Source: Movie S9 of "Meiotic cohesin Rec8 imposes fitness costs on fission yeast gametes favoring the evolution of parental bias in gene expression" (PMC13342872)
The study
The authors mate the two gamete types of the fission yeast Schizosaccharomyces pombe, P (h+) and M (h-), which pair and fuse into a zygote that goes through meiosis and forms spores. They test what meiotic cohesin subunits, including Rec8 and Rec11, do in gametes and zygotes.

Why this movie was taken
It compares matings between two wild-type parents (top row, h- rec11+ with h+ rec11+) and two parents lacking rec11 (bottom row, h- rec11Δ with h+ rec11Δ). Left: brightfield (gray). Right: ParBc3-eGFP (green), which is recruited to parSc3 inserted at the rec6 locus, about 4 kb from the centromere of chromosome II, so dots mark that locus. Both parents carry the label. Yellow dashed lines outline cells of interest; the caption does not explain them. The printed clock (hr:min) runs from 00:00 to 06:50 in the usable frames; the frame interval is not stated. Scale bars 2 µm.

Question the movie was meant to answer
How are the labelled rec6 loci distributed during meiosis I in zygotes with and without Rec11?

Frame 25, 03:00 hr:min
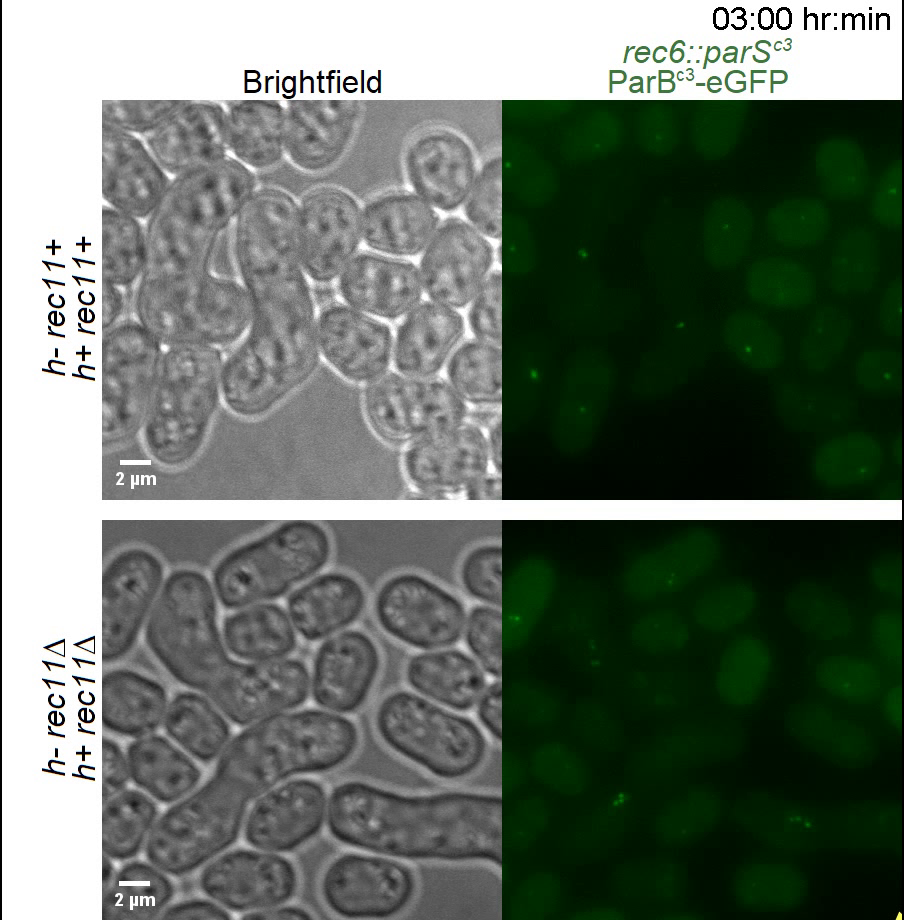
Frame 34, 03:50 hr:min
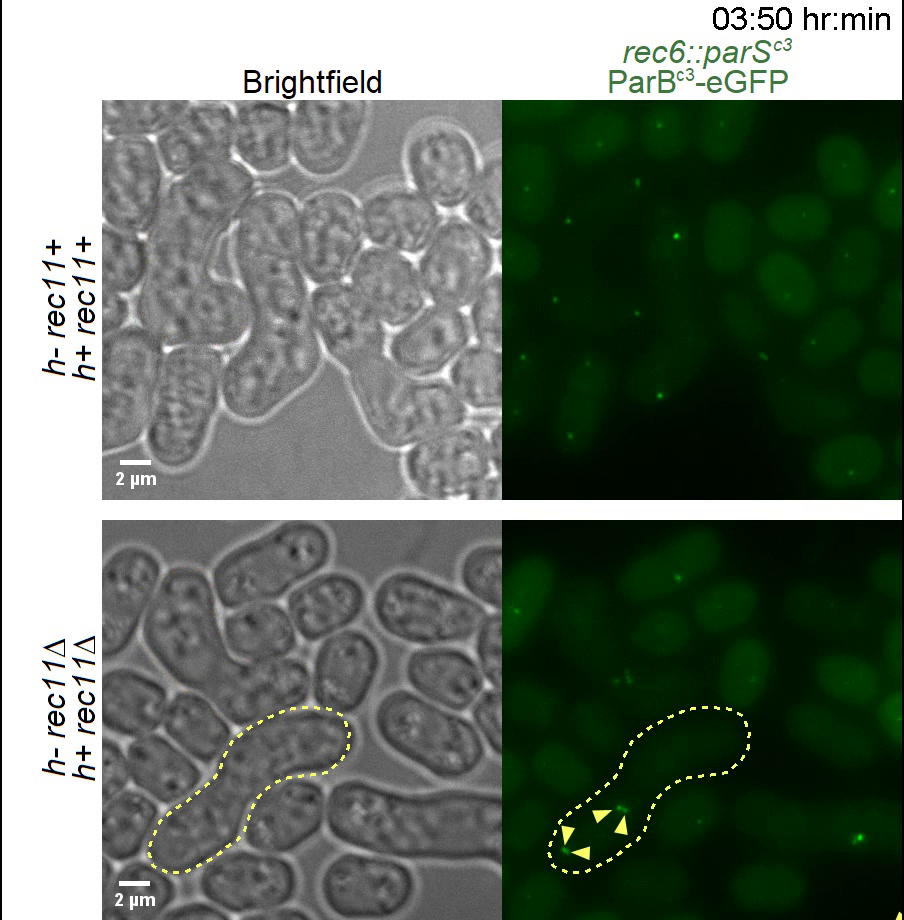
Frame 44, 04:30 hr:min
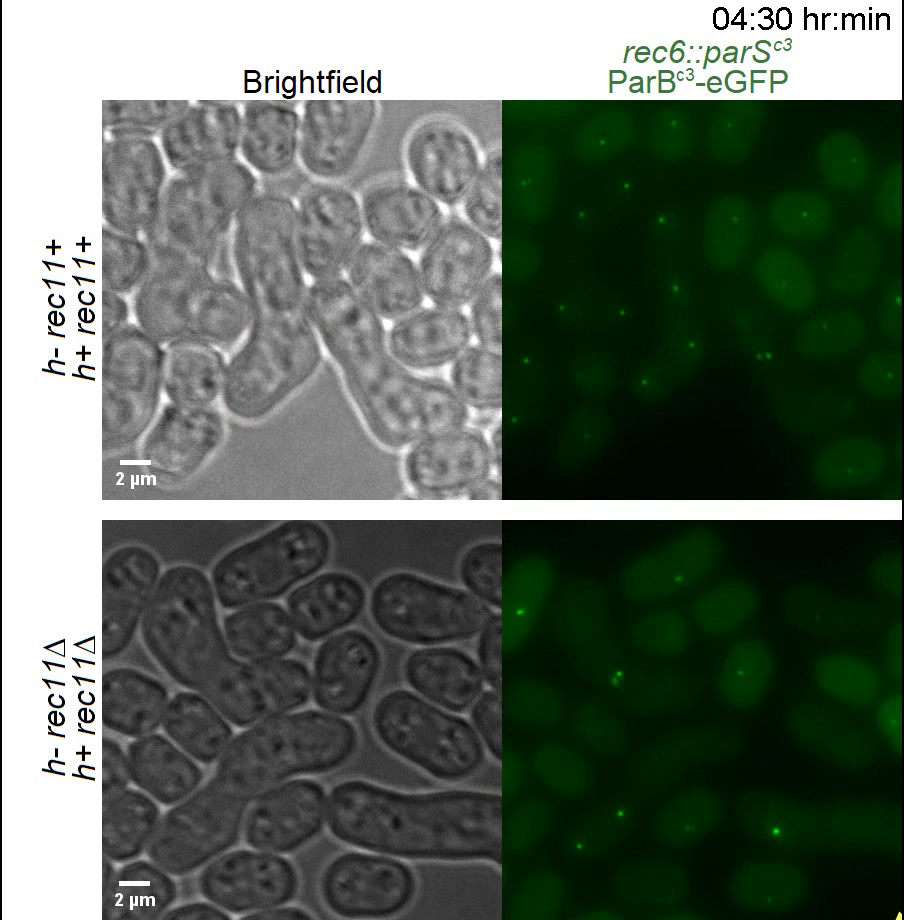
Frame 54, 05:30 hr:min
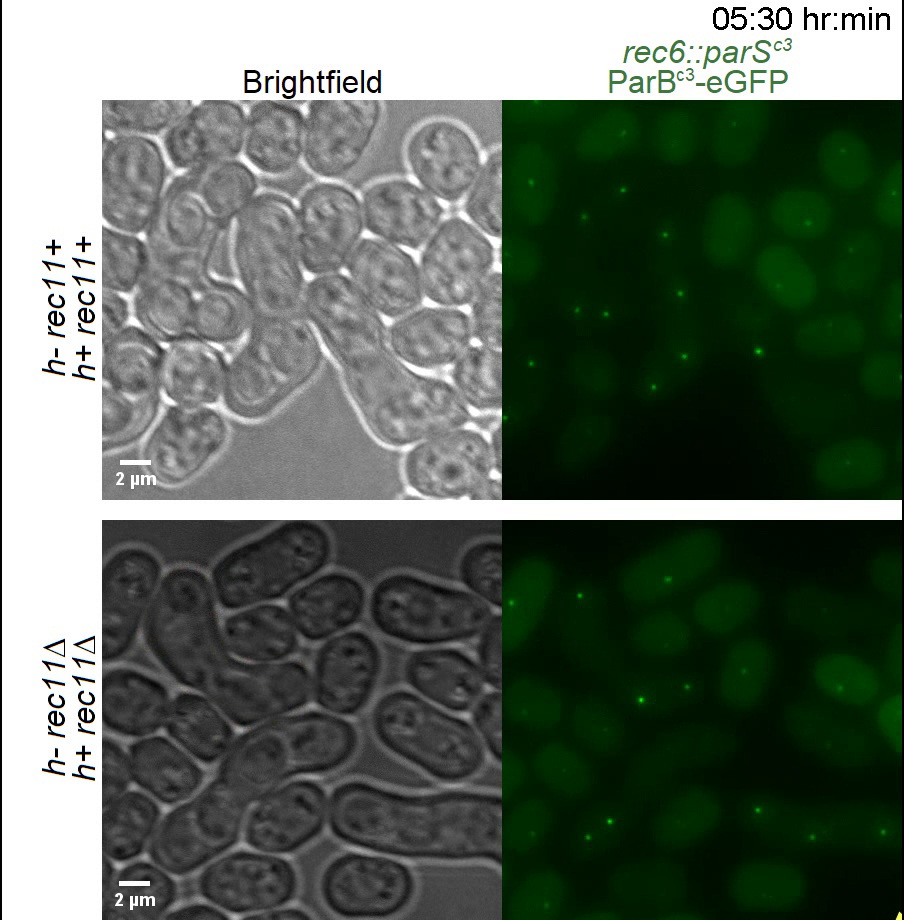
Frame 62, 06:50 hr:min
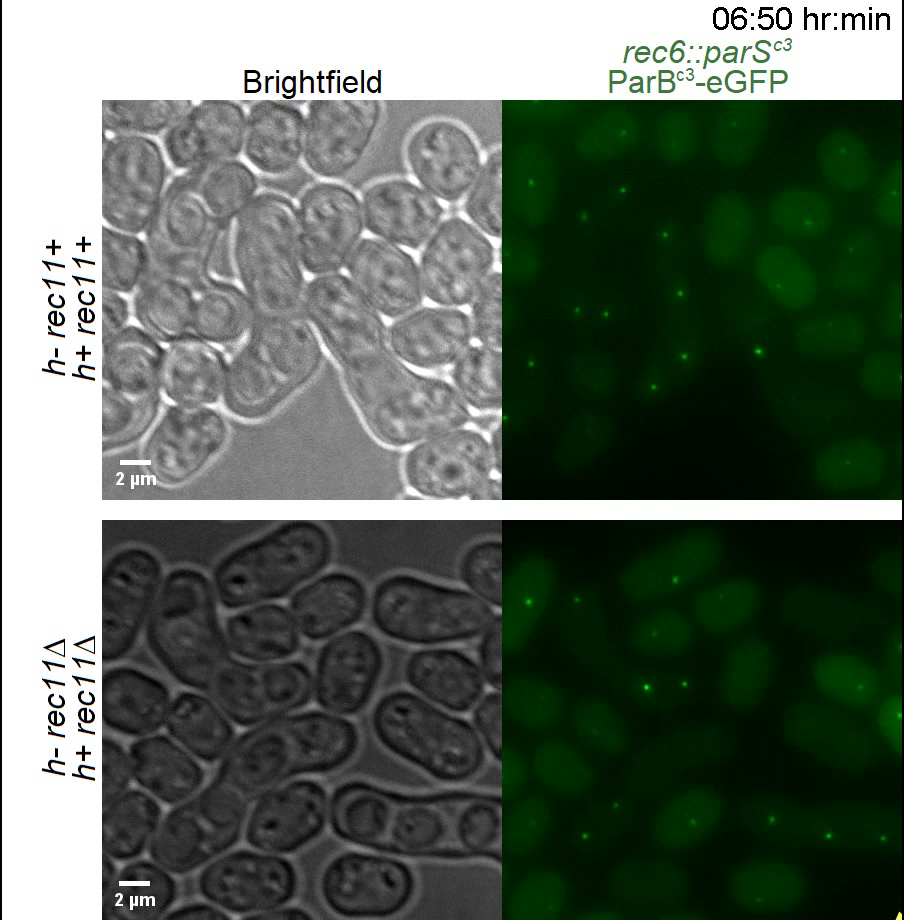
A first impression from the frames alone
3:1 split of the rec6 loci at meiosis I, then a 2:1 split of the three. Frames: a tight cluster, marked as four loci at 03:40, breaks at about 04:40 into one locus in one arm and a group in the other. By 05:00 the authors' arrowheads mark one versus three, and by 05:20 the three have become two close plus one apart, while the lone locus does not divide. Established: reductional segregation keeps sisters together at meiosis I, giving 2:2 or 4:0, so an odd count requires one sister pair to separate. Recombination-deficient zygotes can bi-orient sisters, but protected centromeric cohesion normally resists their separation. Inference: one homolog segregated its sisters at meiosis I while the other did not, so loss of Rec11 may weaken centromere-proximal cohesion or co-orientation in this zygote, and not only arm recombination.

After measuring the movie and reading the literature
Uneven three-to-one chromosome split without Rec11
In one of four followed yeast zygotes lacking Rec11, the copies of a spot next to a centromere split three-to-one instead of two-to-two at the first meiotic division, so one pair of sister copies very probably came apart too early; why it happened was not tested.

The tests that would name a cause (rec12Δ with the same marker, a spindle-pole marker, parent-specific label, z-stacks) could not be run, and the one available repeat came out negative: in Movie S8, 0 of 2 rec11Δ zygotes separate labelled sisters at meiosis I.

Meiosis I normally sends homologs to opposite poles and keeps sisters together. With rec6 labelled on both parental chromosomes, 2:2 is normal and 4:0 is homolog non-disjunction. An odd split requires one sister pair to come apart.

One zygote gives an odd split: the upper of the 2 outlined rec11Δ zygotes in Movie S9. Two doublets gather into a cluster; at 04:40 one focus is in the upper arm and the rest below; at 05:00 three resolve below, then lie as two plus one. The lone focus stays single to 06:50. It holds 0.12-0.24 of the signal at meiosis I (mean 0.18, somewhat below the 0.25 expected, probably from aperture overlap, and well below the 0.5 of a hidden pair); later the three visible foci share it 0.24 : 0.50 : 0.26. Two of two outlined wild-type zygotes give 2:2, then four singles; the other outlined rec11Δ zygote gives 4:0, then two plus two. A third, at the frame edge, is undecided.

So the distribution is seen, and sister separation in this cell is a strong inference (0.9). The later 2:1 needs no second fault.

The cause is untested. Fig. 2I plots greater rec6 sister distance in rec11Δ before meiosis, compatible with looser cohesion. Crossover loss alone promotes bi-orientation of sisters in fission yeast, yet with Sgo1 present their separation is very rare, which counts against a simple crossover account. A sporadic error is possible in one cell.

The paper partly contains the event. Its arrowheads mark 3+1, but the caption names only four co-segregating loci, and says rec8 mutants. Fig. S5C has no 3:1 class and Fig. 2J omits rec11Δ. The nearest opened papers are PMC8061696 on chiasma-lacking cells and PMC4439085, which states that sister centromeres in rec11 mutants stay connected until meiosis II. An older genetic study that I could not open may already report such separation.

I judge it a real event in one cell and a new case of a known kind. Re-scoring the 100 zygotes of Fig. S5C for 3:1, beside rec12Δ, would show whether it matters.

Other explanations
(1) True 2:2 with a hidden second locus in the upper arm: predicts half the signal and a later split; measured 0.12-0.24 at meiosis I, 0.18-0.29 later, and no split. Three foci resolve below. Probability 0.05; no z-stack to close it. (2) Signal from a neighbour, or lost or gained foci: the 1:2:1 share is steady over seven frames and the authors' arrowheads agree. 0.03. (3) Lagging or merotelic chromatid versus stable bi-orientation: not separable at 10 min sampling; both are sister separation. (4) Direct Rec11 role in centromere-proximal cohesion: compatible with Fig. 2I, not supported by S8 (0 of 2). 0.2. (5) Sporadic error or imaging stress: not excluded by one cell; 0 of 2 outlined wild-type zygotes show it, too few to matter. 0.2. (6) Crossover between rec6 and the centromere (about 4 kb): very unlikely (established knowledge).

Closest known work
Nearest opened: PMC8061696 (passages). Same: fission yeast lacking chiasmata (rec12Δ) often bi-orient sisters at meiosis I. Different: rec12Δ, and equational segregation was very rare with Sgo1 present, frequent only in sgo1Δ. PMC4439085 (passages): states that without Rec11 segregation resembles a recombination-deficient mutant and sister centromeres stay connected until meiosis II. Same mutant; this zygote is one exception. PMC3053323 and PMC3100875: tried, not in the open collection, known here only as citations. From memory, unopened and not found: Krawchuk et al. 1999 on rec8, rec10 and rec11 missegregation, which may already report sister separation in rec11. Left as new: one live example of 3:1 in rec11Δ and the absence of that class from Fig. S5C.

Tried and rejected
Hidden second locus: disfavoured by signal share and by no later split. S8 as a repeat: came out against, 0 of 2. Third S9 rec11Δ zygote as a second case: left product about 0.8-1.7 times the other foci and the cell is cut off, so undecided. Correction to my first draft: the 4 px aperture is not inconsistent at frames 45-47 (about 0.25); it fails only where apertures of merged foci overlap. Also dropped: the non-disjunction rate of Fig. S5C as evidence against a cohesion defect, which it does not test. Top-row frames from about 51 to 60 are frozen and were not used as a time series.

